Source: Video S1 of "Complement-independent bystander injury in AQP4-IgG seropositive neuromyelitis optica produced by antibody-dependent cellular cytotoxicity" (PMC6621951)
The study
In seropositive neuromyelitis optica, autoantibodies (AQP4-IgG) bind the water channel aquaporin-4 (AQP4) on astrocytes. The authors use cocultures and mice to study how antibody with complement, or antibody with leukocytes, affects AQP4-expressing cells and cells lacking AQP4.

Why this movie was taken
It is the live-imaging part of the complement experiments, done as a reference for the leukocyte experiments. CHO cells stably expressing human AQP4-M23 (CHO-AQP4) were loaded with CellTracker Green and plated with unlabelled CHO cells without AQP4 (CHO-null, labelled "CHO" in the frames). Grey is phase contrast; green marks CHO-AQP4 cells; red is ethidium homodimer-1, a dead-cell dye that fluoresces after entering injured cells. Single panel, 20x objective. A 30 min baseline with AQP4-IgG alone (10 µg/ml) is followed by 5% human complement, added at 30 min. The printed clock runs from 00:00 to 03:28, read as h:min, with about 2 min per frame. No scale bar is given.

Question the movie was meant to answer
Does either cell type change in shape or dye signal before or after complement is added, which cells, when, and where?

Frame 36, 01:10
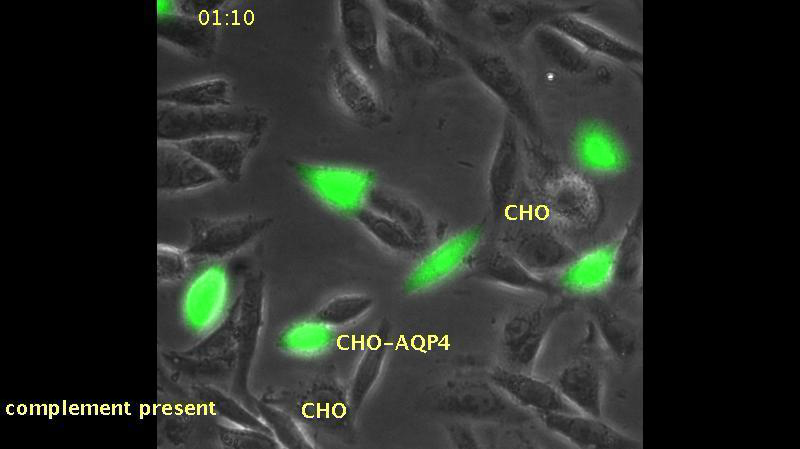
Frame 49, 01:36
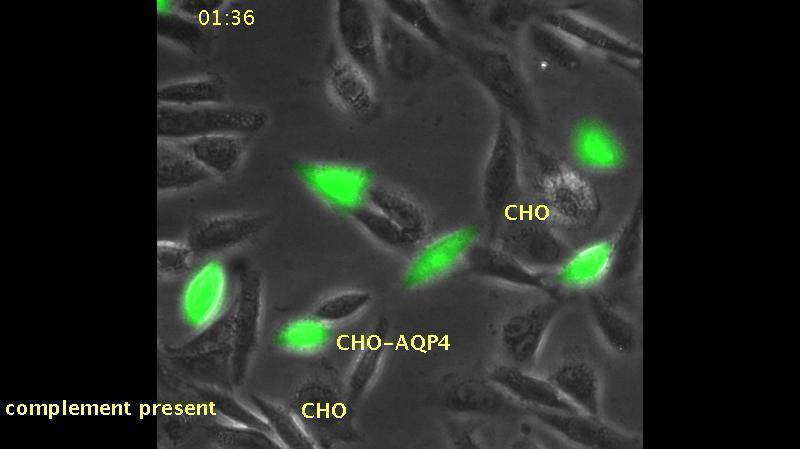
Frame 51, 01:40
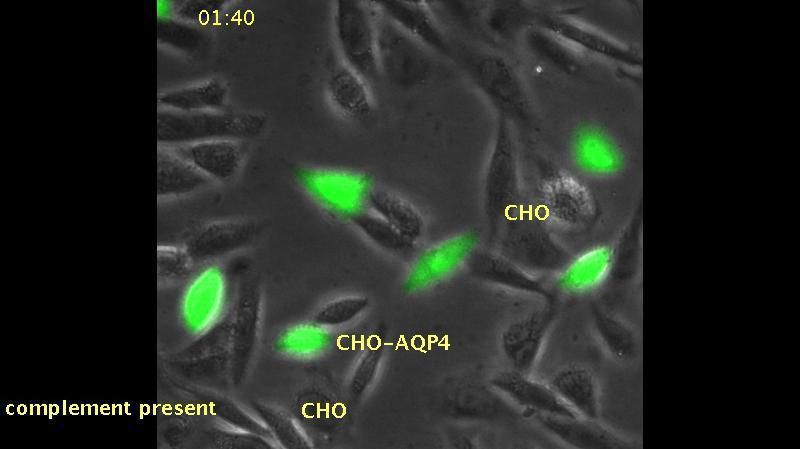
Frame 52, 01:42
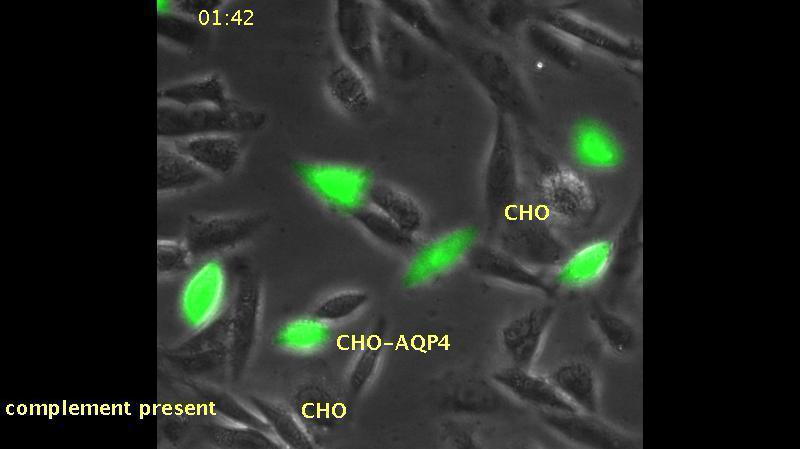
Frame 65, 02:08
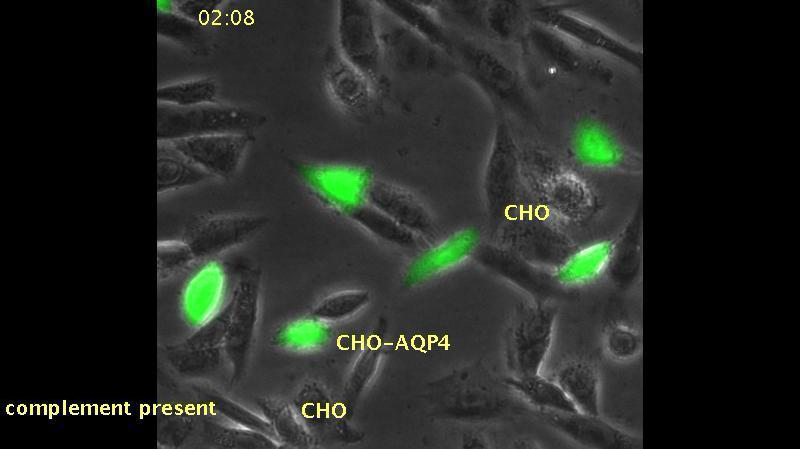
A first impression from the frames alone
A cell lacking AQP4 dies first, while both nearby targets never take up the dead-cell dye. Seen: this CHO-null cell blebs by 02:36 and shows ethidium homodimer-1 at 02:40-02:42, about 16-20 min before any CHO-AQP4 cell. The upper-right and lower-right targets beside it stay CellTracker-positive and ethidium-negative to 03:28. The background would predict targets dying first and neighbours following. Inference: intact, antibody-coated targets may release C5b67 or C5b-9 onto a more vulnerable neighbour, so bystander killing would not need target lysis. Alternatively, serum antibodies to hamster antigens, general serum toxicity or light damage kill this cell independently. This is a single cell with no antibody-free control.

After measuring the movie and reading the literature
Cell without antibody's target died before targets
In one culture treated with antibody and complement, the first cell to let in the dead-cell dye (one of two such cells lacking the antibody's target) did so 16-18 minutes before any target cell, while the two target cells beside it still kept the dye out when filming ended.

What is missing comes first. There is no control movie, no C5b-9 label, no wider field and only one complement movie, so the cause of this death cannot be tested here. The one causal test available, whether closeness to a target predicts null-cell death, gave no support: 0 of 10 null cells lying nearer to a target than the dead cell died, and 14 of the 16 nearest survived (positions by eye).

The observation itself is correct, for one cell. Complement is added at 00:30. A flat unlabelled cell between two CHO-AQP4 cells blebs at 02:36 and its nucleus turns red at 02:40-02:42, the first death in the field. The first CHO-AQP4 cell, 223 pixels away, blebs by 02:54 and reddens at 02:58. A second target and a second null cell follow at about 03:12, so 2 of 6 scored targets and 2 of about 34 null cells die. The two flanking targets show no measurable red to 03:28, while the same measure gives about +175 to +180 levels in the dying targets.

The null cell develops a bright granular rim from 00:44-00:48, long before dye entry. That may be early injury, but another null cell becomes granular and does not take up dye. One flanking target contracts into a bright spindle; the other changes little.

The likeliest reading, about even odds, is complement bystander injury without prior lysis of the adjacent targets. It rests on the paper's fixed cultures, where C1q is only on CHO-AQP4 cells, C5b-9 is on both, and control death is a few per cent. Transfer of terminal complexes to this cell is inference. Against it stand the proximity count, a possible source beyond the image edge 43 pixels away, and weak order statistics: a null cell comes first half the time by chance, and both neighbours survive 40% of the time. Two of 34 is also near background.

The source paper does not state the order. Its counts are made around dead targets at one endpoint, although its arrows mark this cell first. The nearest known result is the same laboratory's 2018 study (PMC6198534): neurons touching astrocytes took up dye while only a subset of astrocytes were permeabilised, and C6-depleted serum abolished killing. What remains new is one timed example in CHO cells. In the NK movie bystanders also redden before the target, but by NK contact.

Scoring null deaths around living and dead targets over many fields, with control IgG and C6-depleted serum, would settle it. I rate this a real, modest, single-cell case of a known kind.

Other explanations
1. Independent death (serum antibodies to hamster antigens, serum toxicity, poor health): about 25%. For: 1 cell; 2 of about 34 null cells dead is close to the few per cent control background in Fig. 1c, which however was measured at 2 h and not 3 h; no proximity effect; another null cell becomes granular far from the dead targets. Against: change begins 14-18 min after complement; same bleb-then-dye sequence as the targets.
2. Dead CHO-AQP4 cell outside the field: about 12%. For: the null cell is 43 px from the right edge, probably within the paper's 100 um range (inference; no scale bar). Against: two live targets lie closer.
3. Misidentified CHO-AQP4 cell with weak or lost label: about 6%. For: dim green patch by the corner target, display thresholding. Against: authors report 100% label retention; no green at baseline.
4. Light or dye toxicity: about 4%. Against: many null cells away from NK cells in S2 stay dye-free to 03:28; no red rise in either baseline.
5. Late dye detection in targets: about 3%. Against: blebbing gives the same order; dead targets show strong red.

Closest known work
Nearest: PMC6198534 (opened), same laboratory, 2018. Same: AQP4-IgG + human complement, phase plus ethidium homodimer time-lapse; early damage and dye uptake in neurons touching astrocytes, while astrocytes changed shape and 'only a subset' were permeabilised; C1q only on astrocytes, C5b-9 on both; no killing with C1q- or C6-depleted serum; toxin-killed astrocytes did not kill neurons. Differs: low-CD59 neurons, not CHO cells of one parental line; no explicit order of a bystander against its own surviving neighbours. LEFT AS NEW: one timed example of that order, in CHO cells. PMC6621951 (opened): the source. PMC5134246 (opened in part): human complement alone kills mouse neurons and oligodendrocytes in monoculture, a precedent for rival 1, not hamster cells. PMC5532786, PMC5316191 (openings only): CD59 limits AQP4-IgG complement injury. The earlier oligodendrocyte bystander paper is known only as cited there, not opened.

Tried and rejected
Closeness to targets as support for a bystander cause: came out against (0 of 10 nearer null cells died; centres placed by eye, so approximate). CellTracker loss as a sign of sublytic injury: rejected, green is saturated and thresholded area falls in every target. Fixed-box red counts: rejected for the upper-right target because of the bleb and arrow, replaced by target masks. Early granular rim as a specific sign of coming death: weakened, the top-centre null cell also becomes granular and does not take up dye. Movie S2 as a repeat: rejected, NK contact. Searches for hamster-cell lysis by human serum and bystander-first complement lysis returned nothing relevant. No true scale; distances are in pixels.

